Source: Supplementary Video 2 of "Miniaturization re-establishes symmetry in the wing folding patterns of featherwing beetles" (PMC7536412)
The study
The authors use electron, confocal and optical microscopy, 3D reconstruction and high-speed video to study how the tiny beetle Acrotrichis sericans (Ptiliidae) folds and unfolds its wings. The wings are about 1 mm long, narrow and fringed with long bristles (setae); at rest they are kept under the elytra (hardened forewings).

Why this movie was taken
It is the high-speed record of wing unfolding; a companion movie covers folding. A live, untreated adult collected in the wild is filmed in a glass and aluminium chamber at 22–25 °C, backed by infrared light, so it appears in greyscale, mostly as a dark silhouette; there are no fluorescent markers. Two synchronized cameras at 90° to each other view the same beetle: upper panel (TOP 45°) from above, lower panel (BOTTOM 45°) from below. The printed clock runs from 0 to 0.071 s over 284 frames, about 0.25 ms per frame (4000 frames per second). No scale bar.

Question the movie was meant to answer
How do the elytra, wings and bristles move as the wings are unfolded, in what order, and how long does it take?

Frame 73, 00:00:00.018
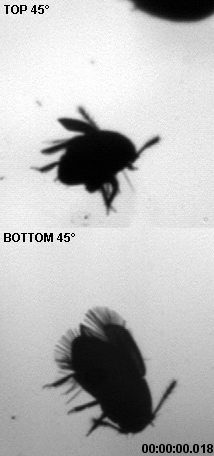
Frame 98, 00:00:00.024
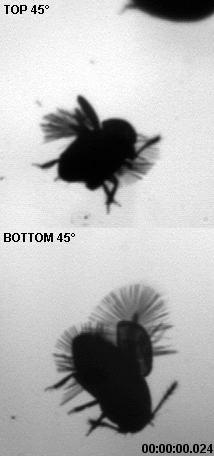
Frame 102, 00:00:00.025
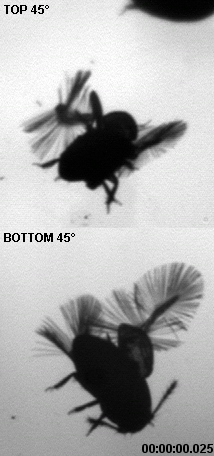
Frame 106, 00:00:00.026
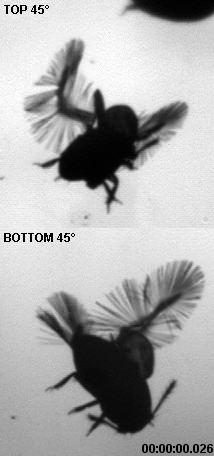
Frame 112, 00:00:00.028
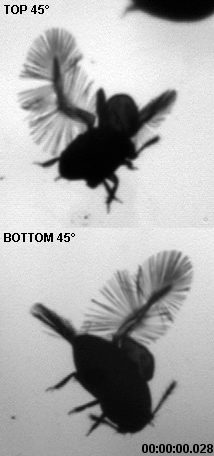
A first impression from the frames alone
Elytra open out of step, yet both hindwings extend almost together. Seen: one elytron jumps clear near 15 ms, while the other makes a second quick step near 19 ms and keeps turning until about 30 ms. Both wings nevertheless splay at 23-24 ms and lengthen at about 24-26 ms, within roughly 1 ms of each other. Inference: extension seems not to be timed by each wing's own elytron. A shared thoracic drive, or a pressure pulse acting on both wing bases, would give this coupling. One event cannot exclude chance agreement.

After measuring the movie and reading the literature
Wing covers open unevenly; wings deploy nearly together
In one filmed wing-opening of a featherwing beetle, the two wing covers open in jerks up to about 2.5 ms apart and then nearly catch up, and the two wings spring out roughly 1 ms apart in the same order, so this movie does not show that the wings ignore their own covers.

What this movie cannot do comes first: it holds one unfolding by one beetle, nothing was manipulated, and the companion movie shows folding at 4 ms per frame. Whether wing timing depends on the covers is therefore untested.

A beetle's hard wing covers must lift before its folded hindwings can spring open. The first reader saw covers out of step yet wings almost together, and proposed a shared thoracic drive or a pressure pulse.

The uneven opening is real, but was partly misread because each cover is clear in only one camera. Both creep from frames 44-47, about 11 ms. Cover A makes a small lift at frame 48. Cover B then makes its first fast step at about 51.5, and A's large jump follows at about 61.7, 2.5 ms later, with overshoot and rebound as though a catch had let go. The later step, near 19-20 ms, occurs in both covers: B at about 77.6 and A at about 81, only 0.7-1.0 ms apart. Both continue turning afterwards.

The wings deploy nearly together. In one camera, bristles start to splay at frames 93-94 for B and 96 for A. A quarter of full extension is reached at about 97-98 for B and 101-102 for A; at half extension the lag is 0.7-1.4 ms, depending on the view. So wing B leads, as cover B does at the second step, and by a similar interval. The wings are no better synchronized than the covers are by then, and the premise of decoupling fails for this event.

This does not prove that each wing follows its own cover. The delay is equal (about 20 frames) only from the second step, chosen after seeing the data; from the main first step it is about 46 frames for B and 40 for A. A's early lift also precedes B's first step. Agreement in order in one event could be chance, and a common muscle drive fits too.

The paper argues for elastic release once the elytra are raised, and against hydraulic unfolding in this family. It gives no left-right timing, and none of Figs 1-4 plots unfolding.

The nearest known case is a stag beetle in which one elytron was raised first and both were high before the wings rotated, although its stacked wings then opened unequally (PMC4013611). What remains new is a set of millisecond left-right times for one featherwing beetle. Measuring several unfoldings would show whether wing lag tracks the lag of the second elytral step.

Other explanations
1) Shared thoracic or axillary muscle drive times both wings without reference to the elytra (the reader's view). For: the lag falls from 2.5 ms in the elytra's main first steps to about 1 ms in the wings; wing-protracting muscles are retained (paper). Against: the elytra are already within 0.7-1.0 ms at the second step, so the wings are no better synchronized than the elytra are by then. Not excluded; about 0.35 as the main timer, and it may act together with release.

2) Pressure pulse into both wing bases. For: hydraulic unfolding reported in larger beetles (PMC4013611). Against: the paper argues it is probably impossible in Ptiliidae (no known pulsating organs; main veins mostly not tubular). Not tested here; about 0.03.

3) Overlapping bristles of the two packets drag or hold each other. For: Fig 1D shows bristles overlapping and packets side by side. Against: no direct sign in the pixels. About 0.07.

4) Projection: each elytron is clear in only one camera, so sizes of steps are not comparable and small lags may be biased. It affects the 2-4 frame lags, not the 10-frame lag. About 0.05 that it explains the remaining order.

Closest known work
Nearest: PMC4013611 (Dorcus titanus, opened at passages). Right elytron raised at 0.62 s, both elytra high at 0.82 s, then hindwings rotate; the upper stacked wing extends first and the two are 'obviously not expanded at the same time'. Same: elytra out of step, then both raised before the wings deploy. Differs: seconds rather than milliseconds, stacked membranous wings, hydraulic veins, clearly unequal wings. Left as new here: millisecond left-right times for one ptiliid unfolding, and both elytra showing a second step nearly in register.

PMC11727282 (Allomyrina dichotoma, opened): staged elytra opening with staged hindwing deployment; no left-right lag for unfolding in the passages read.

PMC9975656 (elytra review, opened at passages): elytra are locked together by several devices; in flight their movement is driven through meso-metathoracic coupling.

PMC8810381 (Paratuposa, opened at passages): elytra move with the wings in flight; nothing on unfolding in the passages read.

PMC7536412 is the source.

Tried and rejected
My earlier statement that bristle splay starts within one frame on both sides did not survive a baseline-corrected test: the lag is 2-3 frames. My earlier extension lag of 2-3 frames becomes about 3-6 frames depending on level and view. The 10% level for A_top is contaminated by elytron A and bristles (96.9 at three thresholds, 100.7 at another) and was not used.

An arc-crossing angle for elytron A failed (locked onto the antenna), so the cross-correlation using it was discarded; edge position and a segmented axis angle replaced it. The axis angle fails after frame 97, when wing A merges with the elytron. One script crashed on empty frames and was fixed.

Searches gave only PMC4013611 as a direct parallel; they cover titles and abstracts of open papers only.

